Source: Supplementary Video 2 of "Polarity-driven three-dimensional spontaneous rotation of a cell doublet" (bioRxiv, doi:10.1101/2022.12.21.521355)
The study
The authors embed single MDCK II cells (a dog kidney epithelial line) in a thin layer of Matrigel close to the coverslip, obtain pairs of adhering cells ("doublets"), and use live imaging, cell segmentation, perturbations and theory to study the shape and movement of these pairs in three dimensions.

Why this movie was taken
It is part of the basic description of untreated cells, showing several examples side by side. Cells express E-cadherin-mNG (grey), which labels cell-cell contacts and is also used to segment cell outlines. There are 12 panels (4 columns by 3 rows), each a separate recording with its own hh:mm clock, starting at 00:00. Panels turn black at different times, apparently as recordings end; one runs to 15:20. Spinning-disk stacks (63x objective, 1 µm z-step) were taken every 10 min. The text does not say whether the movie shows projections or single planes. Neighbouring cells enter some panels. Scale bar 5 µm.

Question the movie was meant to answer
How do single cells and the doublets they give rise to behave in the gel over hours, do they move and in what way, and how similar are the examples to one another?

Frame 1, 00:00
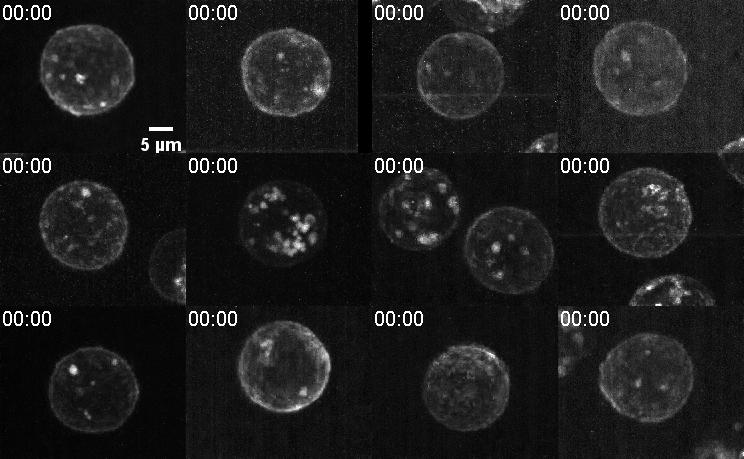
Each panel centres on one MDCK II cell, a kidney epithelial cell that normally lives in a sheet, held to its neighbours by E-cadherin and to basement membrane by integrins. E-cadherin molecules on facing membranes bind each other and link through catenins to cortical actomyosin, so a contact gathers the protein while contractile tension shapes the cells. Here a lone cell sits in Matrigel, a laminin-rich gel its integrins can hold on all sides. The recordings ask what happens when it becomes two: whether the pair stays attached, what shape it takes, and whether it moves as a unit.

At the start, the central cells have no visible partner contact. E-cadherin-mNG therefore lies around the whole periphery as a thin, fairly even rim, without a strong junctional band. The cells are nearly spherical, about 19 µm across, as expected when cortical tension dominates and spreading is weak. This roundness could reflect recent embedding or preparation for mitosis; without a chromatin marker, one frame cannot decide. Bright internal spots are probably E-cadherin in endosomes, lysosomes or the secretory pathway, though autofluorescence may contribute. Their load varies greatly: one middle-row cell is packed with clusters beneath a faint rim, so the examples already differ in how the signal is distributed.

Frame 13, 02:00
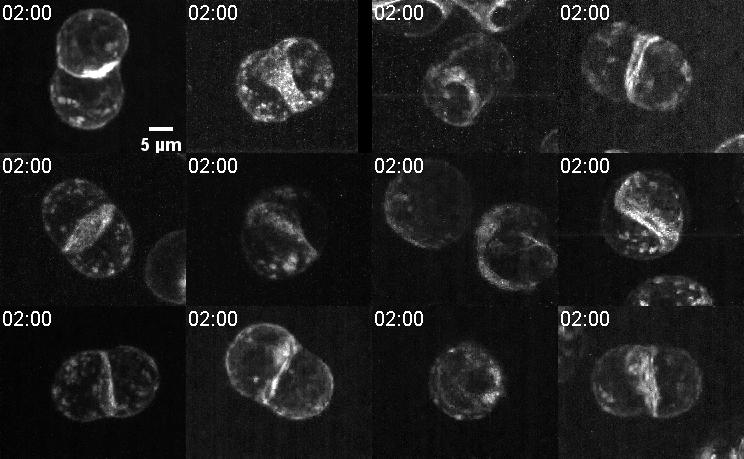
Every central cell divides between 00:20 and 00:40, which settles the earlier question: the round shape was mitotic rounding. Division in all twelve within the same 20 minutes probably means the clocks were aligned to it. The daughters are about 15 µm wide, as expected for half the volume, and stay attached. In the heavily spotted cell, they inherit unequal shares of the clusters.

At 00:40 most daughters are round and meet at a narrow neck. By 01:00 E-cadherin is enriched at most contacts, and the daughters then flatten together as many contacts widen. Probably cadherins are trapped by binding across the new interface while cortical tension falls there. Small spots also multiply, perhaps through E-cadherin trafficking.

The contact reads as a line edge-on and a textured sheet when tilted; the bottom-row pair without a clear line is probably stacked along the viewing axis. Several contacts turn while both cells stay joined, notably in the right-hand middle-row pair, suggesting doublets already rotate. Some interfaces bend, and E-cadherin can concentrate at one edge.

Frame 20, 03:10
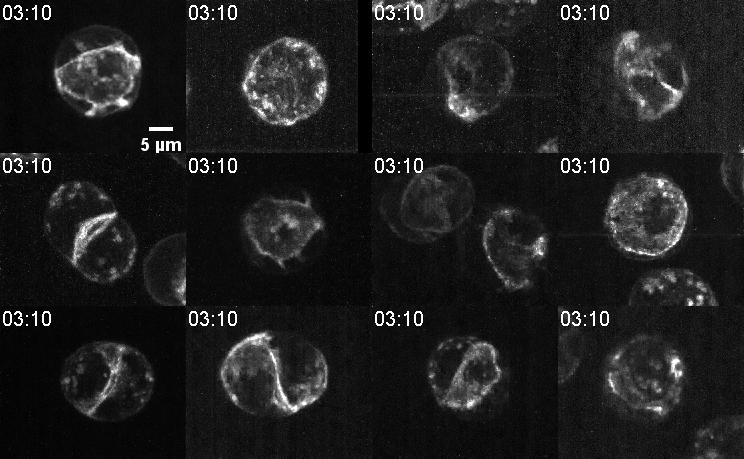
Most doublets now behave as compact units that turn in three dimensions, at visibly different paces. In the right-hand middle-row pair, the E-cadherin sheet swings from oblique to face-on, back to nearly edge-on, and face-on again by 03:00. Its lower neighbour stays in place, so this is not drift of the gel. The left-hand middle-row pair barely reorients. The top-left contact tips from nearly edge-on at 02:10 to face-on by about 03:00, while the pair loses its waist and its long axis shortens from about 25 to 20 µm. Tipping toward the viewer explains part of that rounding, and spreading of the contact under cortical tension probably the rest.

Contacts also lose their flat, symmetric form. In the bottom-row second pair, the interface bends into an S, with brighter E-cadherin along opposite outer flanks, and turns about 50° anticlockwise in the imaging plane between 02:00 and 03:10. Each bright arm lies on the side toward which that end of the contact moves. Each cell is probably polarised and pushing or pulling in opposite directions, which would supply a torque, though one pair cannot show cause. Face-on, the top-left contact has a bright rim with corners, and the second middle-row pair shows spikes, perhaps protrusions from the contact edge.

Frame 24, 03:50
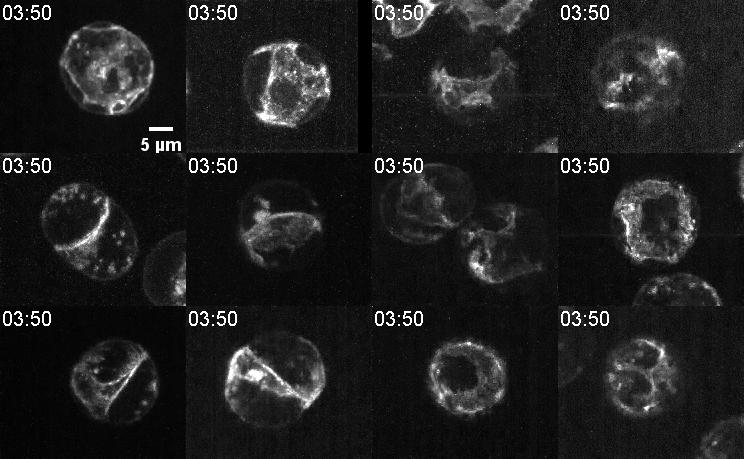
The doublets keep turning as cohesive units, and the fastest now gives a rough rate. In the right-hand middle-row pair, the E-cadherin sheet goes from face-on to edge-on at 03:30 and back to face-on by 03:50. If it kept one direction, that is about half a turn in 40 min; rocking back would look similar. The S-shaped pair turns its contact by roughly 30° further anticlockwise in the imaging plane, with both bright flanks retained. This keeps paired, opposed forces plausible as the drive, though not proven. The left-hand middle-row pair hardly turns, yet its interface straightens and then bows into one cell, so a contact can bend without visible rotation, perhaps through unequal pressure or tension.

Face-on contacts in two pairs show a clear bright margin around a dim centre. In suspended S180 doublets, E-cadherin also gathers in a ring at the contact edge, leaving the centre depleted of adhesion and cytoskeletal proteins [PMC6481720]. Here the gap is probably different: in the authors' other recordings of MDCK doublets, podocalyxin and F-actin fill the E-cadherin-poor part of the contact, as expected of an apical patch that comes before a lumen. Neither is labelled in this movie.

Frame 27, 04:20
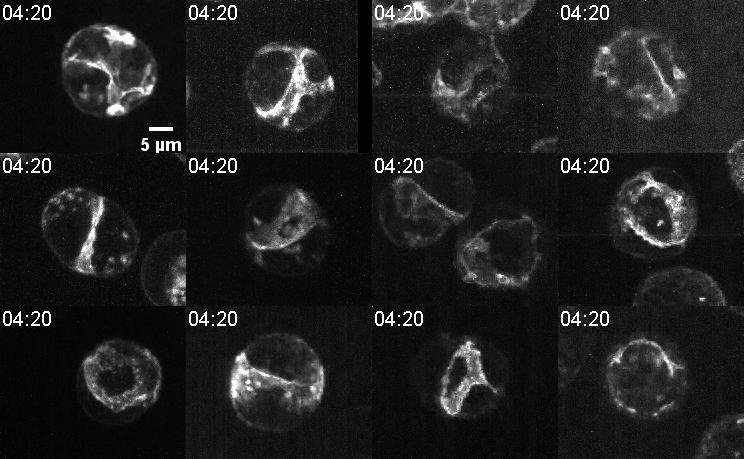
Sustained turning now looks more likely than rocking. The S-shaped pair gives the clearest case: its contact has turned about 95° anticlockwise in the imaging plane since 02:00, without a clear reversal. The right-hand middle-row pair tips its contact away from face-on at 04:00 and presents it face-on again by 04:20, another swing at about the same pace, though direction still cannot be read. Others also swing: the second middle-row pair goes from oblique to a full disc at 04:10 and tilts again, and the top-left contact goes from face-on to edge-on and bends, with bright E-cadherin at its margins. Even the slow left-hand middle-row contact pivots about 25° anticlockwise while the pair's elongated outline changes little, so its cells are probably reshaping or sliding within the space they occupy.

In the third bottom-row pair, the dim centre narrows as the contact tilts. That favours a flat, E-cadherin-poor region over a rounded lumen, which should stay round. The second middle-row disc has only a small dim centre, so rim enrichment varies between pairs.

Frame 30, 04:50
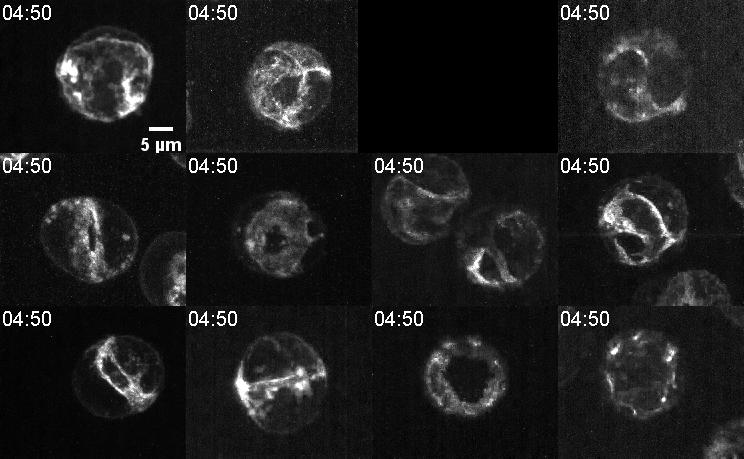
The doublets keep turning, and the third bottom-row pair now tests the lumen idea directly. Its contact turns edge-on at 04:30, where the E-cadherin sheet is a thin line with no visible swelling, then opens by 04:50 into a ring around a large dim centre. A large rounded lumen should have parted the two membranes, so a flat contact with E-cadherin gathered at its rim is now favoured. That quarter turn takes about 20 min. The right-hand middle-row pair goes face-on, edge-on and face-on again between 04:20 and 04:40, faster than my earlier estimate if it keeps one direction; 10 min sampling barely resolves this.

The slow left-hand middle-row contact also tips out of edge-on, exposing a dim slit, while the S-shaped pair's interface swings about 25° in plane and looks straighter. In the fastest pair, E-cadherin arcs extend from the contact over one cell, probably where one partner's protrusion overlaps the other.

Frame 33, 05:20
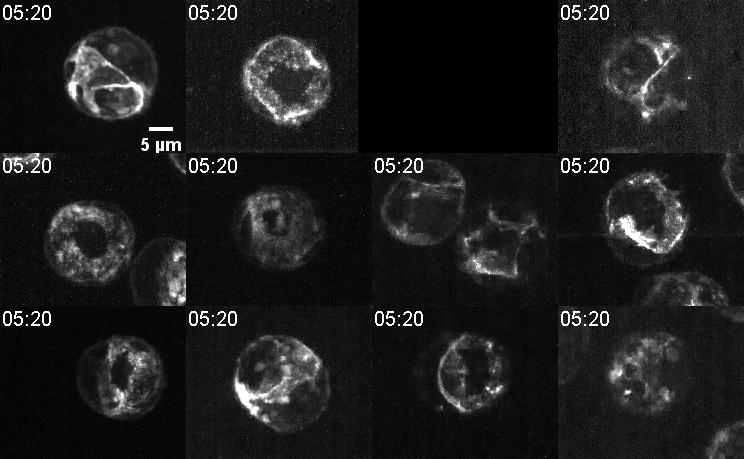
The slowest doublet now joins the turning. In the left-hand middle-row pair, the contact tips steadily over 30 min from almost edge-on to face-on, and the pair's outline becomes round. Its long axis swinging toward the viewer explains part of this, but the pair had already begun to shorten while its contact was still edge-on, so compaction probably adds to it. This weakens my earlier idea that its cells were mainly reshaping in place. The pairs therefore seem to differ more in pace and timing than in whether they rotate. The S-shaped pair's contact turns another 30° or so in the same anticlockwise sense. The second middle-row contact goes from face-on through edge-on and back, whereas the third bottom-row pair stays face-on until about 05:00, then tips.

The left-hand contact's dim slit opens into a round hole as it tips, as a flat E-cadherin-poor centre would. The top-row second pair also shows a ring, so this layout is shared by several doublets. Rims are not smooth: the third middle-row contact becomes a spiky polygon by 05:20, probably where actomyosin pulls on discrete adhesion points or protrusions extend. The top-left contact folds into loops, perhaps as the partners overlap.

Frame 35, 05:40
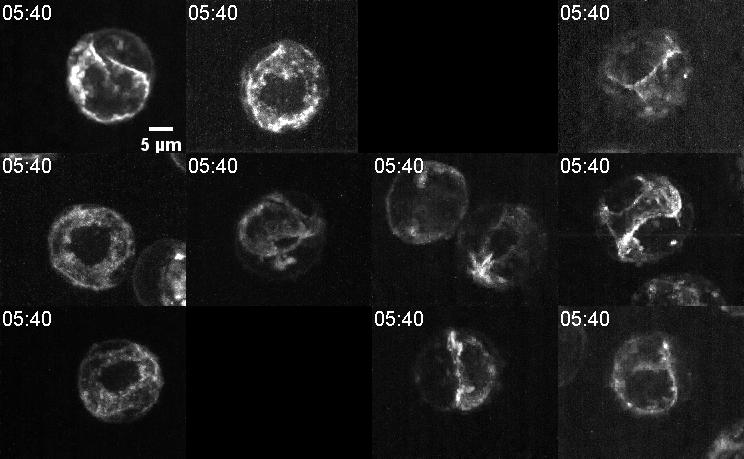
The doublets keep turning, and their contacts refold within tens of minutes, so the junction behaves as a deformable sheet. The top-left pair's loops open into one broad outline by 05:40, while the second middle-row contact goes from a nearly face-on disc to a folded sheet. The compact bright body beside that fold is probably one of the internal clusters its cells inherited, not junctional E-cadherin. Shifting cortical tension and protrusions probably bend the sheet as the partners push on each other.

The right-hand middle-row contact tips from a ring into a bent strip with bright E-cadherin at opposite ends. It resembles the S-shaped pair, whose recording has now ended, giving tentative support to paired, opposed polarity, though a tilted, warped disc could look similar.

The third bottom-row contact returns to a nearly straight edge-on line, again without a visible swelling, while the bottom-left slit opens into a ring. The left-hand middle-row ring stays face-on as its dim centre widens: tilting has paused, although spin about the viewing axis would be hard to see.

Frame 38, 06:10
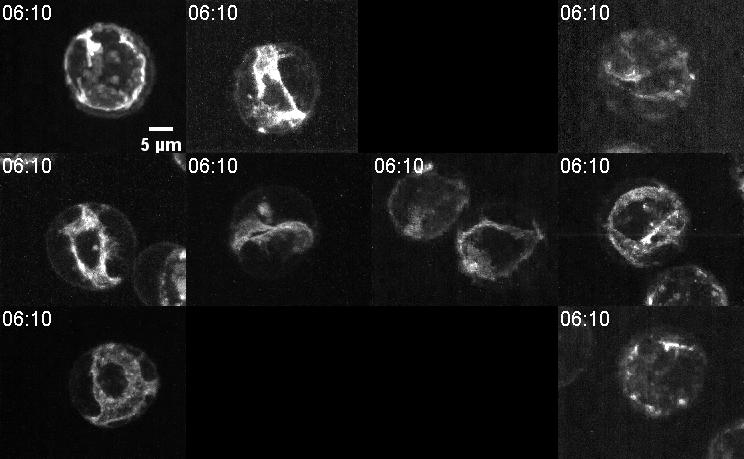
The doublets keep rotating, and at least one turns faster than I had estimated. The third bottom-row pair goes from edge-on at 05:40 to a face-on E-cadherin ring at 05:50, just before its recording ends: about a quarter turn in 10 min rather than 20. The left-hand middle-row pair stays face-on until 05:50, then tips again, narrowing its ring to a lens by 06:10, so its tilting is intermittent. The top-row second pair likewise goes from ring to oblique, while the top-left contact opens to face-on.

The second middle-row contact swings from a disc at 05:50 to a wavy, nearly edge-on sheet, with an inherited internal cluster inside one of the cells it separates. This S-like bend adds another example of an asymmetric contact, compatible with oppositely polarised partners, though folding could look similar.

Several rims become angular, and the third middle-row contact draws out to a point by 06:10. Actomyosin probably pulls on discrete adhesion sites, or a protrusion extends from the contact edge; E-cadherin alone cannot separate these.

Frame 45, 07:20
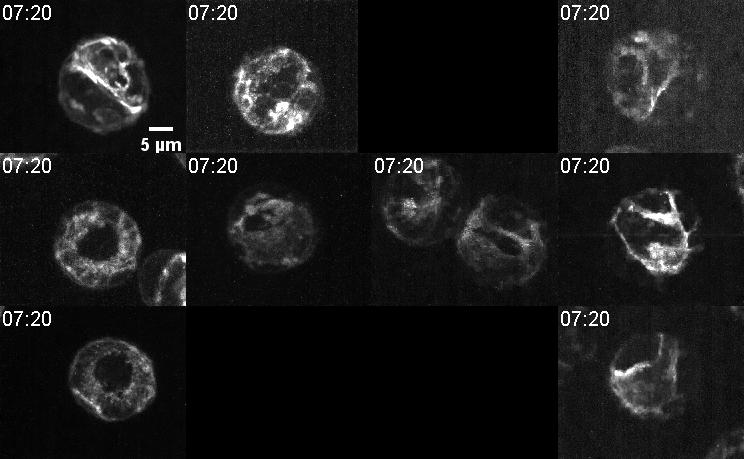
The slower doublets now complete sizeable swings, strengthening the idea that rotation is common to the pairs and that they differ mainly in apparent pace; spin about the line of sight would be hard to see. The left-hand middle-row contact narrows to a thin edge-on sheet by 06:40, then opens to a face-on ring by 07:10. If it keeps one direction, that is about half a turn since 05:50, in 80 min. The pair now stays round even with its contact edge-on, so it has truly compacted. The bottom-left pair goes from ring to edge-on to ring within about 50 min, then lingers face-on. The second middle-row contact swings in 10 to 20 min, close to the sampling limit.

Both rings collapse to thin sheets edge-on without swelling, so a flat E-cadherin-poor centre is favoured over a large rounded lumen here too.

The top-left contact becomes a taut, straight edge, with folded E-cadherin loops over one cell only. Unequal protrusion or membrane overlap probably causes this asymmetry. The bottom-right pair's spotted rim gives way to a continuous bent sheet, through tilting, junction strengthening or both.

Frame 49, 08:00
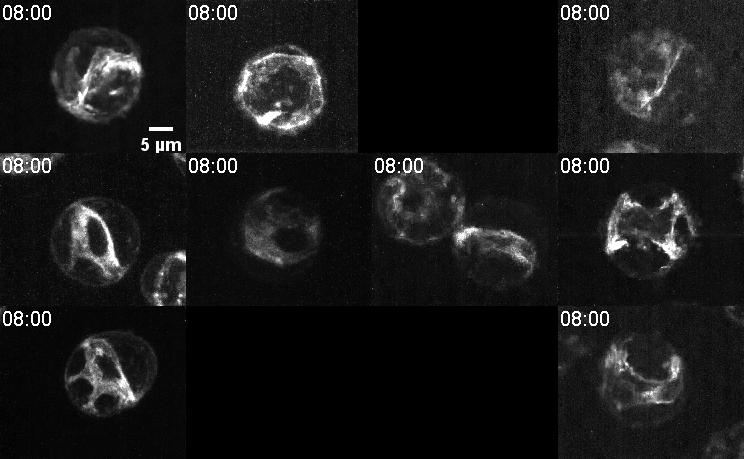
The top-left pair now joins the S-shaped pair in showing sustained rotation rather than rocking. Its taut E-cadherin edge turns about 80° clockwise in the imaging plane between 07:20 and 08:00, and the looped signal travels with the same cell. The S-shaped pair had turned the other way, which argues against a shared flow of the gel. The loops' asymmetry persists through the turn, as a stable front or overlap would, though E-cadherin cannot identify its cause.

Pace still differs: the right-hand middle-row contact goes from edge-on at 07:30 to a broad disc by 07:50, while the top-right contact hardly turns.

The contacts also remodel. As the bottom-left ring tips, its single dim centre gives way within about 10 min to several gaps separated by E-cadherin bands; the left-hand middle-row pair gains a second gap. Some gaps probably lie between contact arms reaching over one partner, but tilting may reveal them. The right-hand middle-row contact becomes a four-cornered sheet with bright corners, and the bottom-right one cups one cell, probably through uneven tension and protrusion.

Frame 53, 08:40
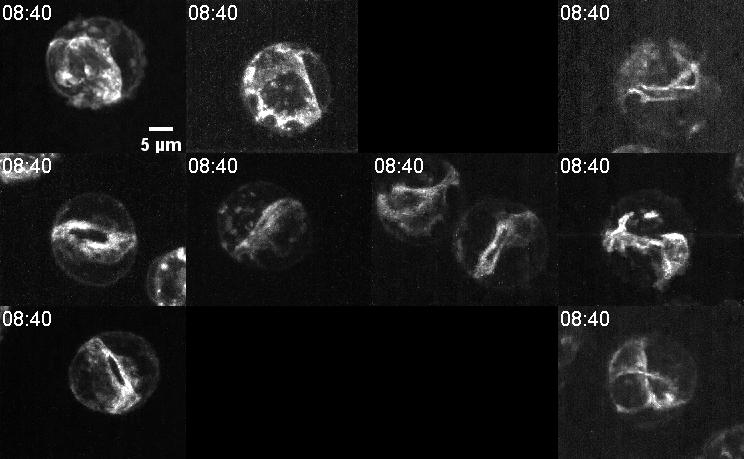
Several doublets now turn persistently in one direction within the imaging plane, easier to read than the tipping seen earlier. The third middle-row contact passes through upright and turns about 100° clockwise in 40 min. The left-hand middle-row contact turns about 50° the other way. Opposite directions argue against gel flow or stage motion and favour a drive within each pair. The top-right contact, which hardly turned before, now swings about 50°, so pace varies over time within a pair.

S-like contacts recur: the right-hand middle-row sheet ends with E-cadherin arms over opposite cells, and the bottom-right contact forms loops on opposite sides. This fits partners each pushing or reaching over the other, though their motility machinery is unlabelled.

In the left-hand middle-row and bottom-left pairs, the side arms fade and the extra gaps disappear by 08:30, then a single slit reopens. The arms were probably temporary overlaps that retracted, although turning could hide them.

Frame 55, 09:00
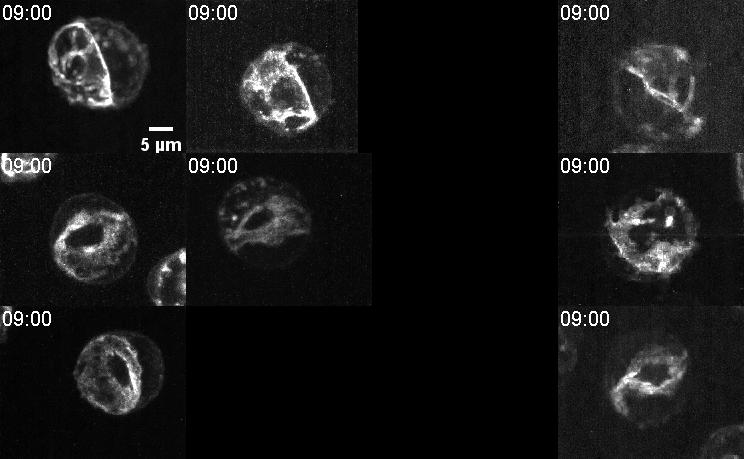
The doublets keep turning, and the right-hand middle-row pair shows how its S shape and its ring relate. Its E-cadherin sheet, with arms over opposite cells at 08:40, becomes separate bright patches around a dim centre by 08:50 and a broad, ragged ring by 09:00. The arms are therefore probably parts of one bent, rim-enriched contact seen at different tilts. That doesn't rule out opposed protrusions, but the S outline alone is weaker evidence for them.

The third middle-row contact turns another 20° or so clockwise before its recording ends, and the top-right contact turns roughly 35° clockwise, so both still rotate. The left-hand middle-row and bottom-left slits open further into rings as their contacts tip.

The second middle-row contact, with its spotted cell above it, again shows the dim gap that has appeared in most of its face-on views since about 04:40. Its return after so many swings suggests a lasting E-cadherin-poor patch in the sheet rather than chance folds. The top-left pair regains its taut edge with loops over one cell, so this asymmetry recurs and probably reflects lasting unequal protrusion or overlap.

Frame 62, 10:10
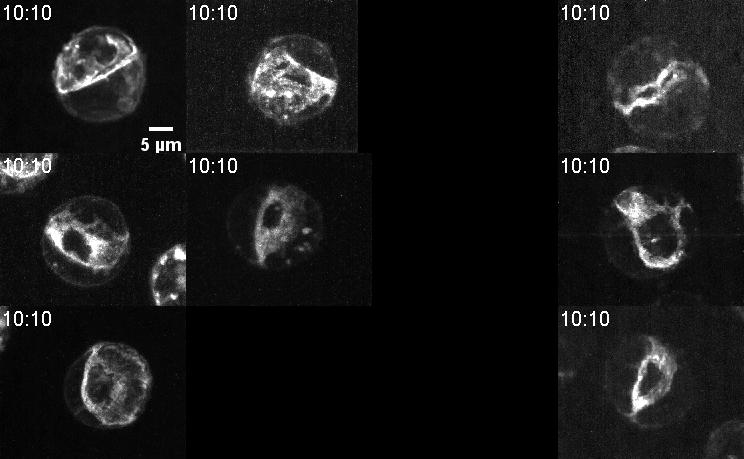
The doublets keep rotating, and several hold one direction for over an hour. Between 09:00 and 10:10, the top-left E-cadherin edge turns about 80° clockwise and the top-right contact more than 100°. The top-left loops stay over the same cell, so that pair's asymmetry again travels with it. The left-hand middle-row contact turns the other way, still arguing for drives within each pair.

The second middle-row pair gives an independent check: its spotted cell moves from above the contact to its lower right as the contact turns with it, so the cell bodies rotate along with the junction. Its gap, about 5 µm across, stays open through face-on and tilted views, as a lasting E-cadherin-poor patch would. A small lumen remains possible there. The bottom-right contact, however, thins to a line at 09:20, then reopens as a ring, as a flat, rim-enriched contact would.

The right-hand middle-row contact changes form almost every 10 min, too fast to follow its direction.

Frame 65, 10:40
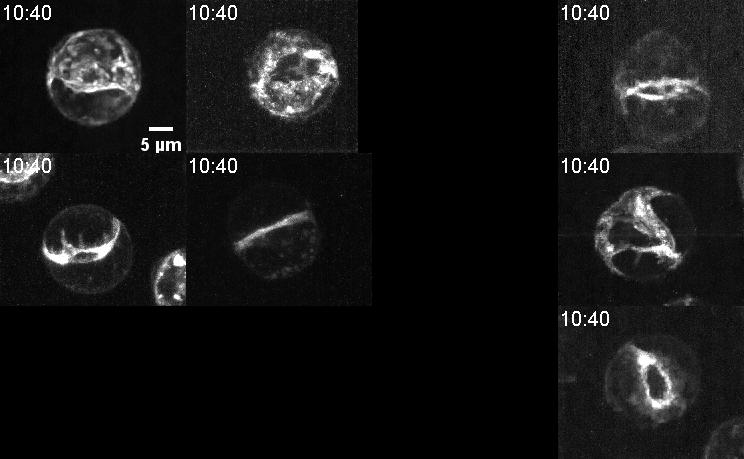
The second middle-row pair now answers the question I left open about its dim gap. As the contact turns about 60° clockwise, the gap narrows to a slit, and by 10:40 the E-cadherin sheet is a thin, nearly straight line about 1 µm wide with no bulge. A lumen of the gap's width should still part the membranes edge-on, so a flat centre cleared of E-cadherin is favoured; a thin cleft would be below what this view can show. The spotted cell ends up beneath the contact, again rotating with it.

The top-right contact does not pass the same test. It turns about 35° clockwise as two E-cadherin strands 2 to 3 µm apart, joined at their ends, and never closes to one line. A ring held at a steady tilt while the pair spins about the viewing axis would look like this, but so would a narrow lumen. The top-left edge continues about 30° clockwise, and its looped cell is back above it as at 06:50, nearly one full turn if it kept direction through the face-on views near 08:20. The bottom-right contact goes from ring to a slim form and back in 30 min.

The left-hand middle-row contact tips into a cup around one cell, with E-cadherin spikes reaching up that cell's side. These are probably protrusions or membrane folds from the partner, held by cadherin adhesion; actin is unlabelled. The bottom-left recording has ended.

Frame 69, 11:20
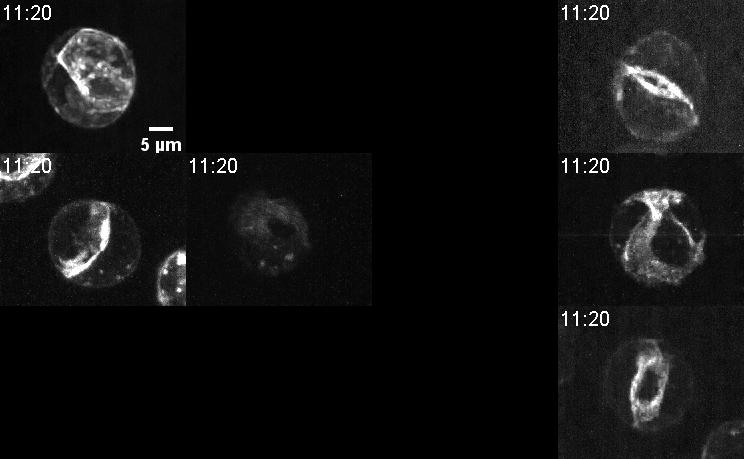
The doublets keep rotating, and the second middle-row pair completes the test of its gap. Its edge-on E-cadherin line opens from 10:50 into a broad sheet, and the same small, off-centre gap widens to about 5 µm as the contact nears face-on. The gap therefore outlasted the edge-on view, where nothing bulged, as a flat patch cleared of E-cadherin would. Contact and internal spots dim together at 11:20, so this is probably focus or imaging rather than junction loss.

The left-hand middle-row spikes shrink and are gone by 11:00, leaving a smooth cup around the same cell. They were probably short-lived protrusions or folds, though turning could hide them. The cup's persistence suggests a lasting pressure or tension difference. It turns some 50° anticlockwise, while the top-left contact turns about 50° and the top-right about 30° clockwise, extending their earlier directions. The bottom-right ring opens face-on by 11:00, then tips again. The right-hand middle-row sheet refolds from strip to disc within 20 min.

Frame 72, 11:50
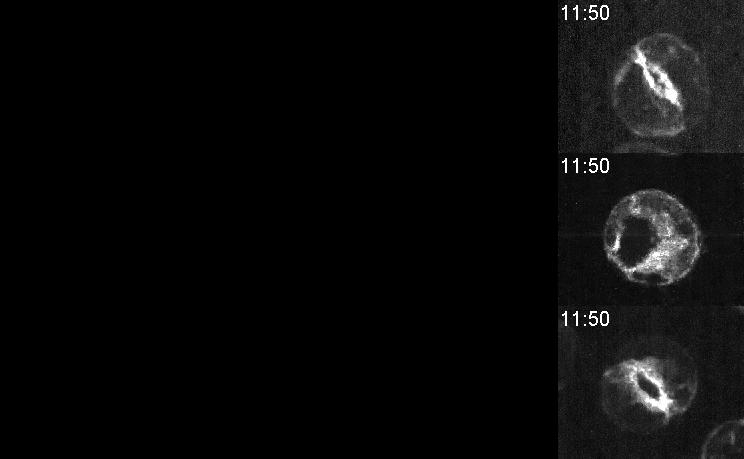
The three doublets still being recorded at 11:50 remain attached, and the two that can be followed in plane continue their earlier turns. The bottom-right contact turns roughly 40° anticlockwise, narrowing from a ring to a slim double line at 11:30 and reopening by 11:50. Its two strands stay about 2 µm apart at 11:30 without bulging, so either the ring was not quite edge-on or a narrow cleft parts the cells. The top-right contact turns about 20° clockwise, close to its earlier pace. It too stays a double line, 2 to 3 µm across, so a flat tilted ring and a narrow lumen both remain possible there.

The right-hand middle-row sheet goes from an S at 11:30 to a face-on sheet with a large off-centre gap at 11:50, repeating the S-to-ring sequence, which fits one bent contact tipping.

Before its recording ends, the top-left pair replaces its taut edge with two opposed E-cadherin hooks within 20 min, so that asymmetry is not permanent. Turning or refolding under uneven tension could cause this. The second middle-row pair brightens at 11:30 with its gap intact, supporting an imaging cause for the dimming.

